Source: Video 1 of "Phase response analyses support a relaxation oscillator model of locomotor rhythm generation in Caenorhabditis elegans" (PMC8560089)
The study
The authors film the bending movements of young adult hermaphrodite C. elegans, briefly inhibit muscles with light at different points of the bending cycle, and combine this with computational modelling to study how the locomotor rhythm is generated.

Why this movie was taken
It is an example of the light-perturbation experiment. A freely moving worm expresses the light-activated inhibitory opsin NpHR in body wall muscles (Pmyo-3::NpHR). A closed-loop targeting system illuminates the anterior region with green light (532 nm; pulses of 0.1 s in the main experiments). Dark-field imaging with red light, 10X objective, recorded at 40 Hz; the worm appears bright on black. Worms in these experiments were usually in a viscous dextran solution between glass slide and coverslip. Green shading marks the time and place of illumination; the paper does not explain the thin green outline around the worm. The movie opens with a title card; later frames print frame number, time in seconds, DLP status (presumably the light projector) and 0.5x speed. Single panel, no scale bar visible in the frames supplied.

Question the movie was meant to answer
What, if anything, happens to the worm's posture and movement during and after brief illumination of its anterior region, and when?

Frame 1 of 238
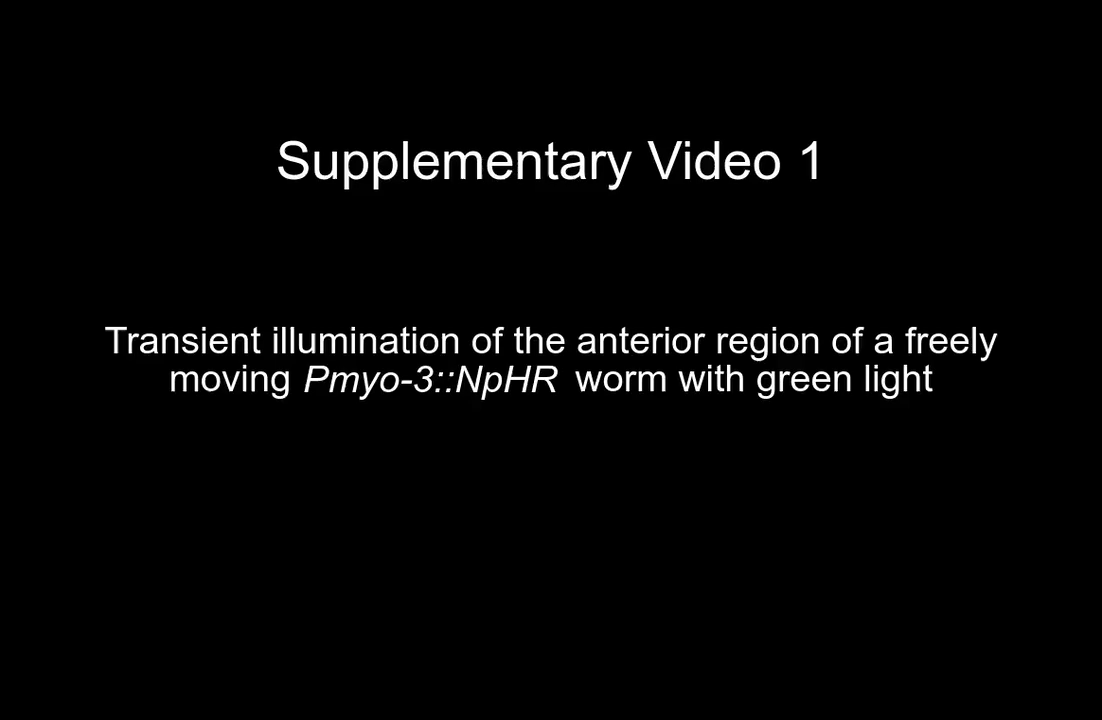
The undulating worm bends through 95 body wall muscle cells arranged in four longitudinal strips, two dorsal and two ventral. Known work shows that cholinergic motor neurons excite muscle on one side while also driving GABAergic neurons that relax the opposite side, so dorsal and ventral contractions alternate. During forward movement, bends arise near the head and travel tailward, pushing against the surrounding fluid. Motor neurons are also thought to sense body curvature [PMC5780042], so muscle may shape the rhythm as well as obey it.

The experiment tests that feedback. The myo-3 promoter puts NpHR, a light-driven chloride pump, in body wall muscle; green light should move chloride inward, hyperpolarize the cells and reduce contraction within a fraction of a second. The motor neurons do not carry the opsin, so if a brief anterior pulse shifts the timing of later bends, the rhythm generator has probably registered the lost muscle output or the changed posture. If the muscles merely follow a neural clock, bending should resume on its original schedule.

The worm's state cannot be judged yet: this frame is only the title card, naming the Pmyo-3::NpHR strain and anterior illumination, and gives no baseline posture or bending phase.

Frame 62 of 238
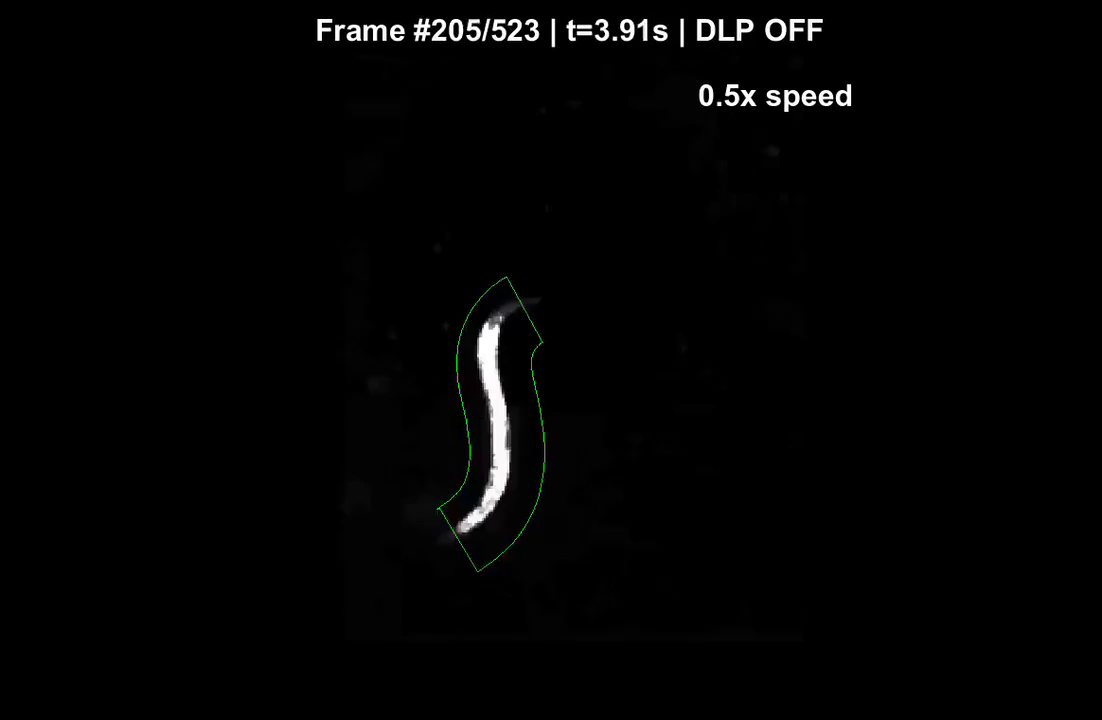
The worm holds two opposite bends at once, which fits out-of-phase muscle activity along its length: one bend lies near each end, with a straighter midbody where curvature changes sign. Muscle on the inside of each bend is shorter and muscle on the outside longer. Which side is actively contracting now cannot be read from shape, because in a viscous medium curvature lags behind muscle force.

The end tapering to a long, dim whip is probably the head, since the pharyngeal region scatters less light than the granule-filled intestine, but both ends are thin and a single posture cannot confirm the direction of travel.

The projector is off at 3.91 s and no illumination shading is visible, so NpHR should not be pumping chloride now. This posture is a provisional baseline; the recording's own counter shows that its first 204 frames are not included here.

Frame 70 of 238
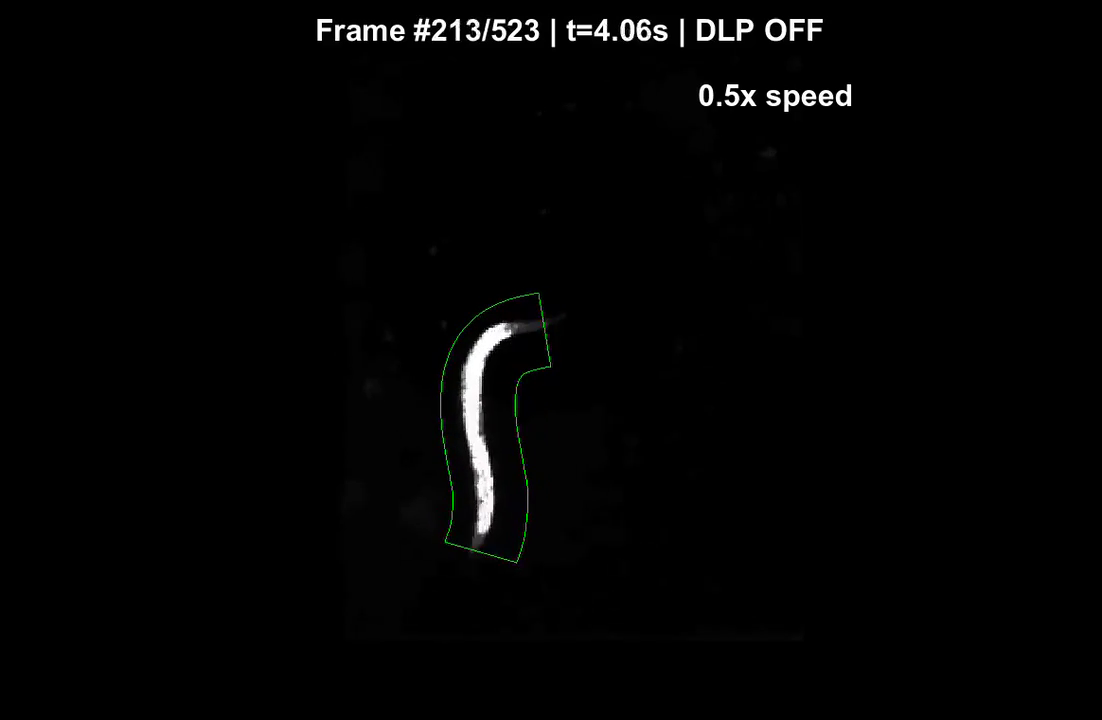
The worm is passing bends along its body. Over about 0.15 s, the bend behind the dim, thin end keeps its strength but moves back, its peak going from about 18% to 23% of body length, while the opposite bend moves toward the other end, which loses its hook and straightens. If the worm is swimming forward, the thin end is the head. A reversing worm with its tail at that end remains possible; illumination of the anterior should settle this.

Ahead of the travelling bend's peak the body is already opening, and behind it muscle on the inner side is probably shortening while the opposing muscle lengthens. From about 4.0 s the thin tip tilts slightly back the other way, perhaps the start of the next half-cycle. Known models pass bending tailward through neural coupling and curvature sensing; shape alone cannot separate them.

The projector reads off throughout, so this is probably ordinary rhythm rather than NpHR inhibition.

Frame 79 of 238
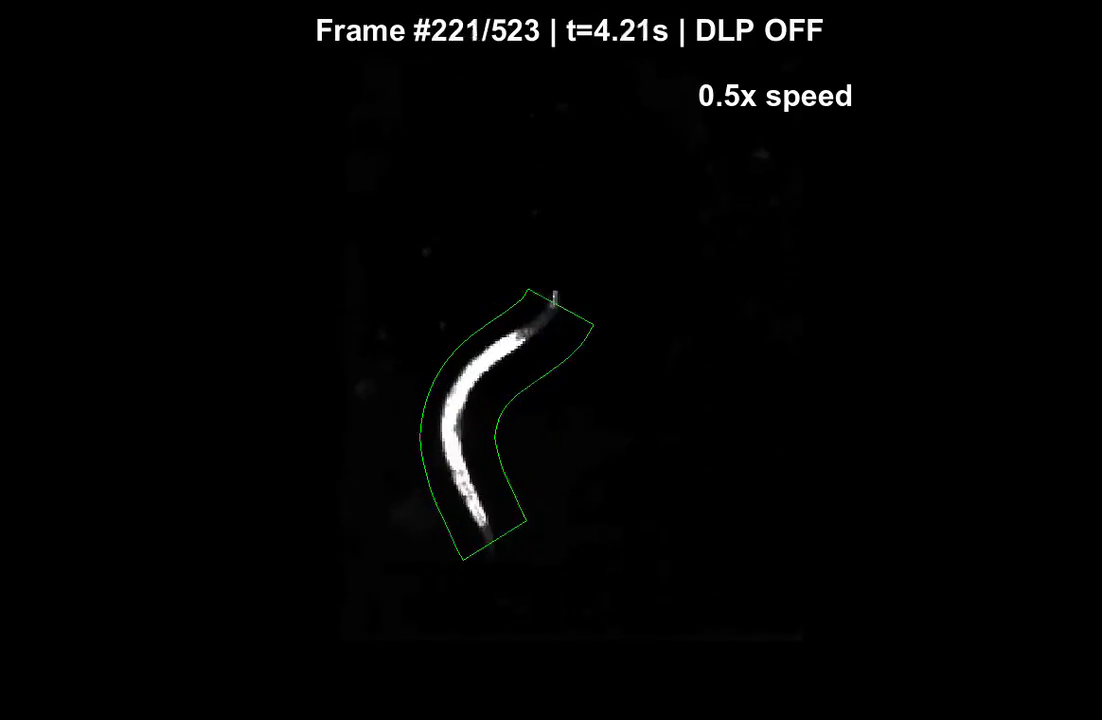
The worm finishes one bend and starts the opposite one in about 0.15 s, strengthening the idea that the thin, dim end is the head. The main bend leaves the region behind that end, broadens and reaches midbody, while the older opposite bend near the other end flattens away. That travel direction fits forward locomotion, though the body has not advanced clearly enough to confirm it independently.

The slight tilt of the tip noted earlier has grown into a distinct counter-bend, most obviously in the last few hundredths of a second. The head has therefore probably switched which side's muscle is dominant, with excitation on the new inner side and GABAergic relaxation opposite, while midbody muscle still carries the previous half-cycle. In models of this circuit, sensed curvature helps trigger such switches, but a neural clock could look the same.

The projector still reads off, so this reversal is probably the worm's own rhythm, the kind of timing a pulse might shift.

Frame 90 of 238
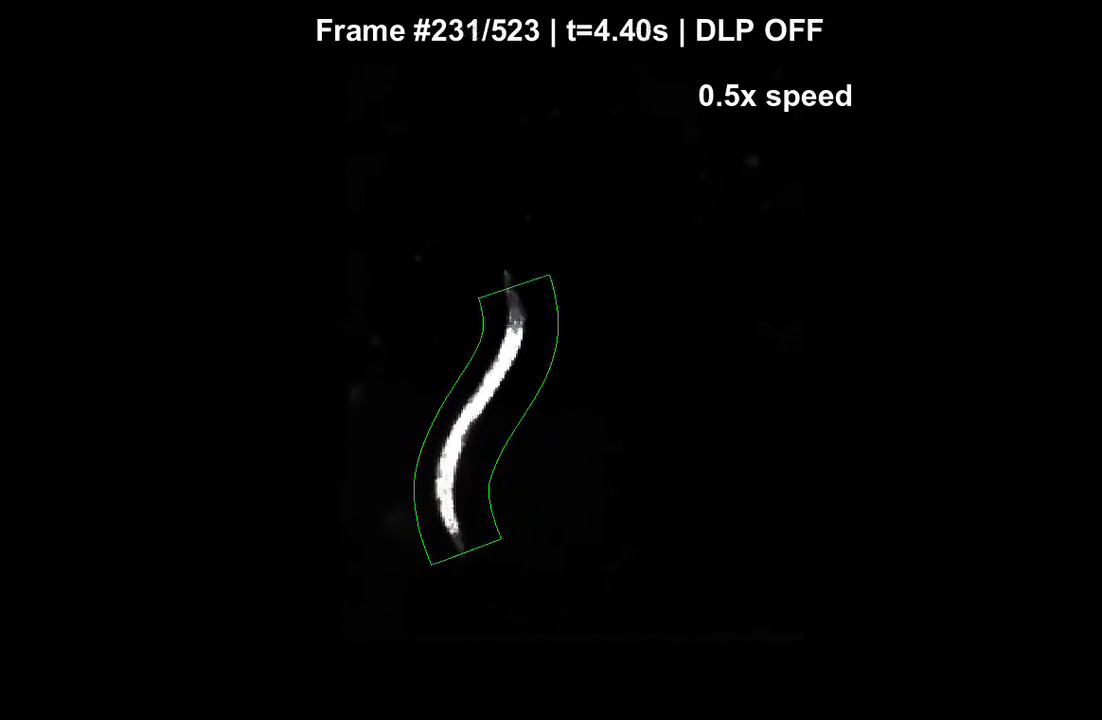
The worm carries its new half-cycle out of the head and into the body, so the counter-bend that began at the thin end now includes the region just behind it. Meanwhile the older, opposite bend moves on from midbody into the posterior third, covering roughly a quarter of the body in 0.19 s, and the midbody between them straightens as curvature changes sign. Muscle is therefore probably in opposite phases front and back. This continued travel away from the thin end further supports it being the head, although net advance is still hard to judge.

In other work, B-type motor neurons driving forward movement sense local curvature and induce a bend in the same direction farther back [PMC5780042], which would explain this smooth handover. The bend at the very front peaks near 4.3 s and then moves off the tip into the neck, so the tip is already losing curvature by 4.40 s while the neck bend is at its strongest. Head muscle is therefore probably nearing its next switch. The projector reads off, so this remains unperturbed baseline.

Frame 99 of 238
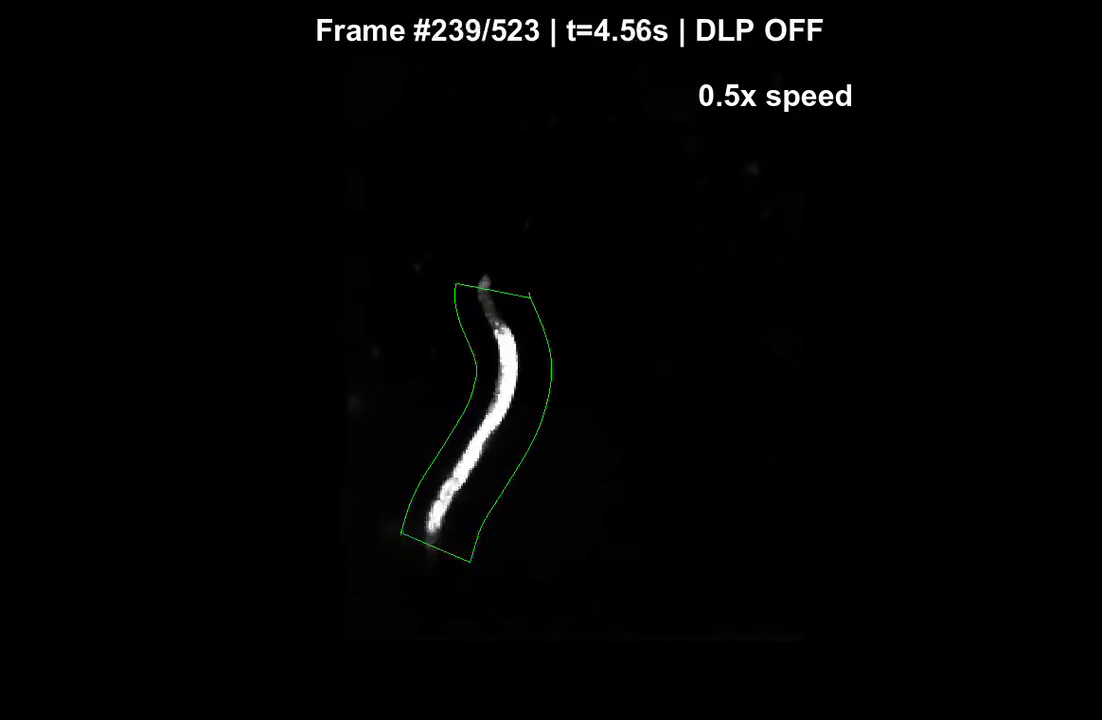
The worm completes the handover between half-cycles. The bend that began at the head moves back until its peak lies about a quarter of the way along the body and its curve reaches midbody, while the older, opposite bend runs out at the tail, leaving the posterior almost straight. In 0.16 s the front bend has gone from sharing the body with the older one to dominating it, so muscle on its inner side has probably kept shortening as the bend moved back. The posterior muscle that produced the old bend has probably relaxed, with the new half-cycle yet to arrive.

The head tip, which had been curving with the bend behind it, begins to point outward from about 4.45 s and by 4.56 s is clearly turned away from the neck's curve. It resembles the tilt that preceded the last switch and probably marks the next one. If so, head half-cycles last roughly 0.45 s, a tentative baseline against which a pulse-induced shift could be judged.

The projector reads off, so this rhythm is still probably unperturbed.

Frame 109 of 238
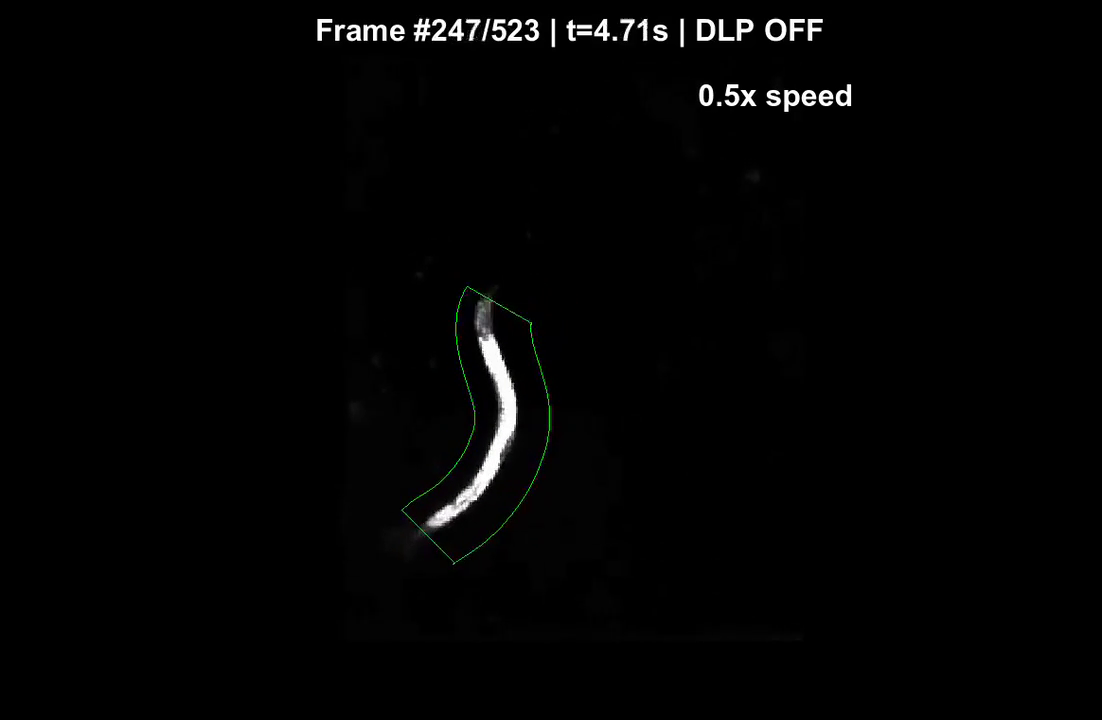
The worm starts its next half-cycle at the head while the previous one spreads through midbody and into the posterior. The misalignment of the head tip seen earlier grows into a consistent counter-tilt, so the head has probably begun another switch in muscle dominance. The main bend moves from about a quarter of the way along the body to nearly halfway and broadens. The nearly straight posterior now curves the same way, suggesting that muscle there is being recruited into the travelling half-cycle.

Tilts at comparable stages recur 0.45 to 0.5 s apart, which implies a full cycle of a little under 1 s. Other work finds that the period lengthens as viscosity rises [PMC4277086], so this is plausible for a viscous medium, where resistance slows how quickly muscle force becomes curvature. One repeat gives only a rough estimate.

The projector still reads off, so the switch is probably spontaneous. Suspended specks have slipped tailward together by a little under a tenth of a body length since 3.91 s while the worm stays nearly centred, which fits slow forward swimming followed by a tracking stage.

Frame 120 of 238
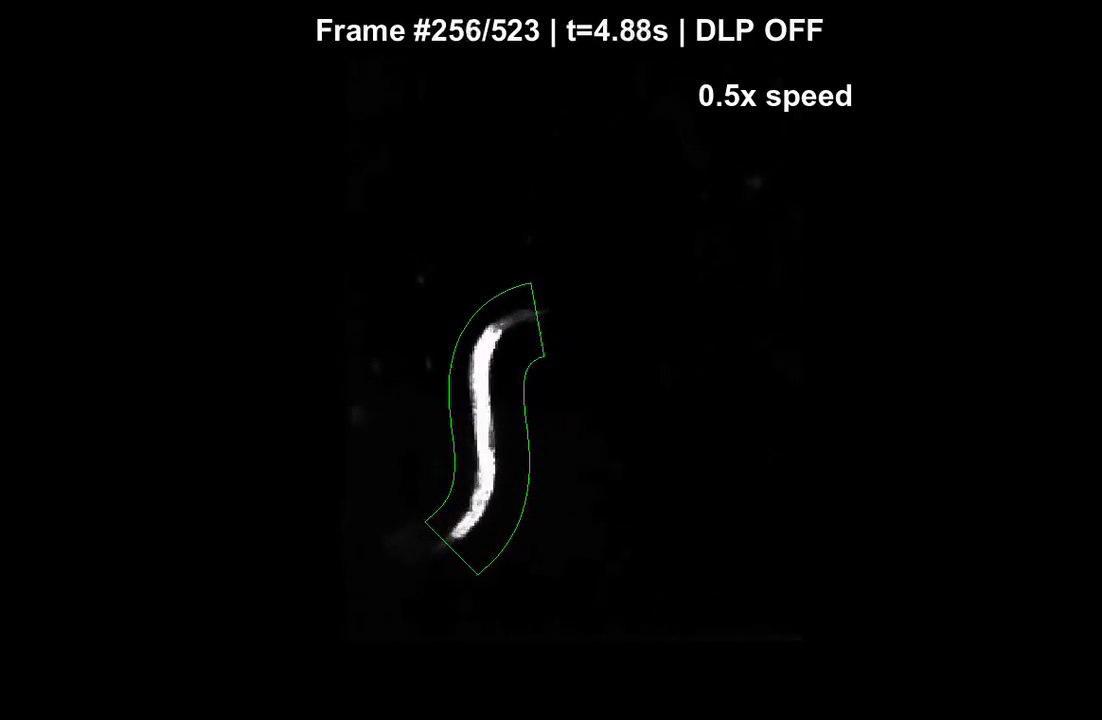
The worm completes its switch at the head and carries the new half-cycle into the neck. The counter-tilt noted earlier grows at a nearly steady rate, swinging the head through about 60 degrees relative to the body between 4.71 and 4.88 s, until it is a clear hook and the region just behind it is curving too. Muscle on the hook's inner side is probably now dominant, while inhibition helps the opposite side lengthen. The previous bend moves from midbody into the posterior third and the midbody straightens, so front and back are again in opposite phases.

This posture almost repeats the one near 3.95 s, with every bend on the same side, so it closes the first full cycle and gives a direct estimate of about 0.93 s. The arrangement also mirrors the one about 0.5 s earlier, which suggests the two sides take similar times. A steady swing gives no sign by itself of a threshold in muscle drive, but viscous drag could smooth one out.

The projector still reads off, so the switch is probably spontaneous.

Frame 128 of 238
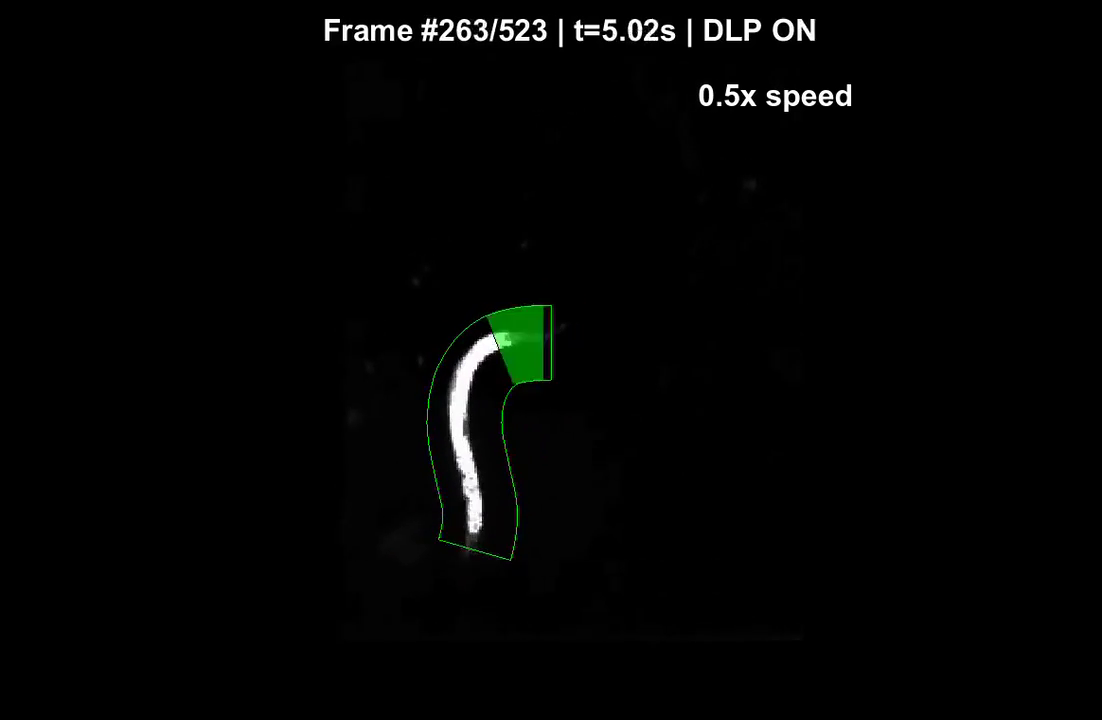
The worm reaches the pulse with its anterior strongly bent, and anterior muscle is now being inhibited for the first time in this clip. The projector comes on between 5.00 and 5.02 s and illuminates roughly 10 to 25% of body length behind the tip of the thin, dim end, leaving the extreme tip outside the shading. This settles that this end is the head and that bends have been travelling tailward. The light spans both sides of the body, so NpHR should hyperpolarize dorsal and ventral muscle together. The contracting inner side should lose the most tension.

Before the light, the worm was keeping its rhythm: the bend moved back until its peak lay about a quarter of the way along, at the rear edge of the lit zone, while the older opposite bend ran toward the tail and flattened. Ahead of that peak the head and neck were already opening. Head-tip curvature had changed sign by about 4.95 s, and neck curvature had fallen by about a third from its maximum near 4.9 s. Neck and body repeat the state near 4.08 s, about 0.93 s earlier. The pulse therefore lands on a spontaneous head switch that has just begun.

No posture change can yet be assigned to inhibition, because muscle tension and viscous drag need time to respond.

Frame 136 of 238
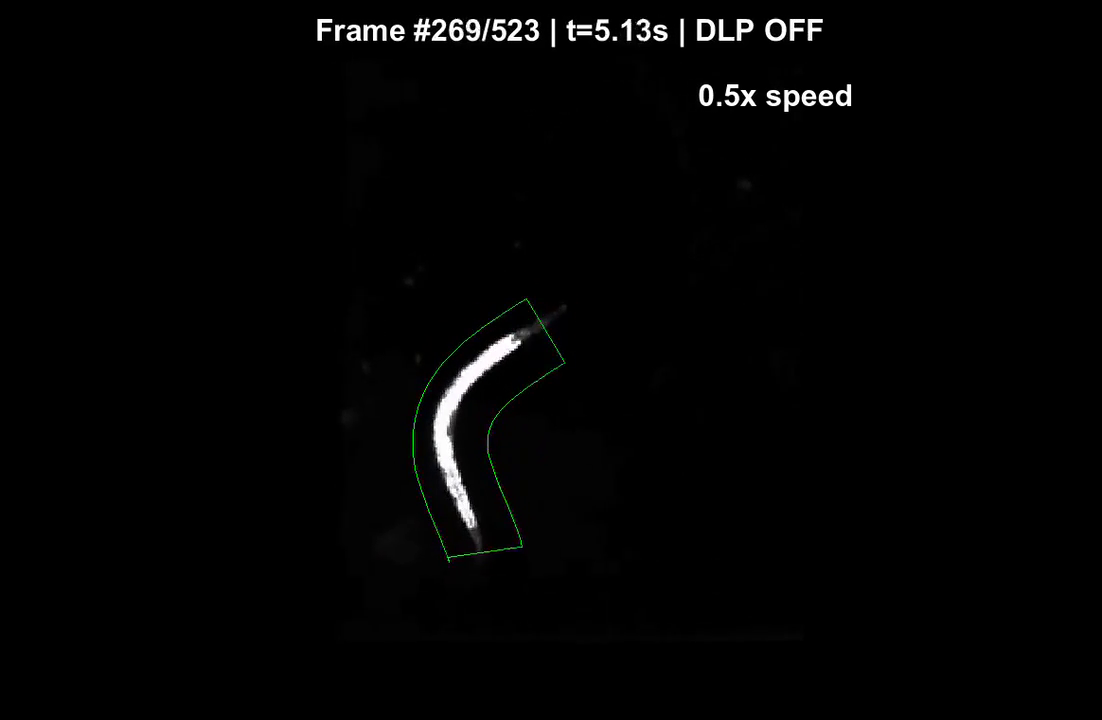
The worm's anterior third unbends during the pulse, but much of this is probably the spontaneous head switch that began before the light. Light stays on the region behind the head tip for about 0.1 s and is off by 5.13 s. Over that time the hook opens from about 45 degrees relative to the body to less than 15, until head and neck form a nearly straight line. Reduced muscle tension with elastic recoil would produce such an opening, yet the anterior opens at close to the pace of the unperturbed switch one cycle earlier, so its speed alone does not reveal NpHR's action.

The more telling sign is at the front. The faint tip, tilted outward at light onset, falls back almost into line with the neck instead of growing into a counter-bend, as it did in the previous switch. That suggests that the muscle driving the new side has also lost force.

The unlit body keeps its rhythm: the main bend moves to about midbody, and the posterior loses its opposite bend and begins to curve with it, about 0.94 s after it last did so. Bends already launched therefore continue travelling tailward. Whether the rhythm is shifted depends on when the next head bend develops.

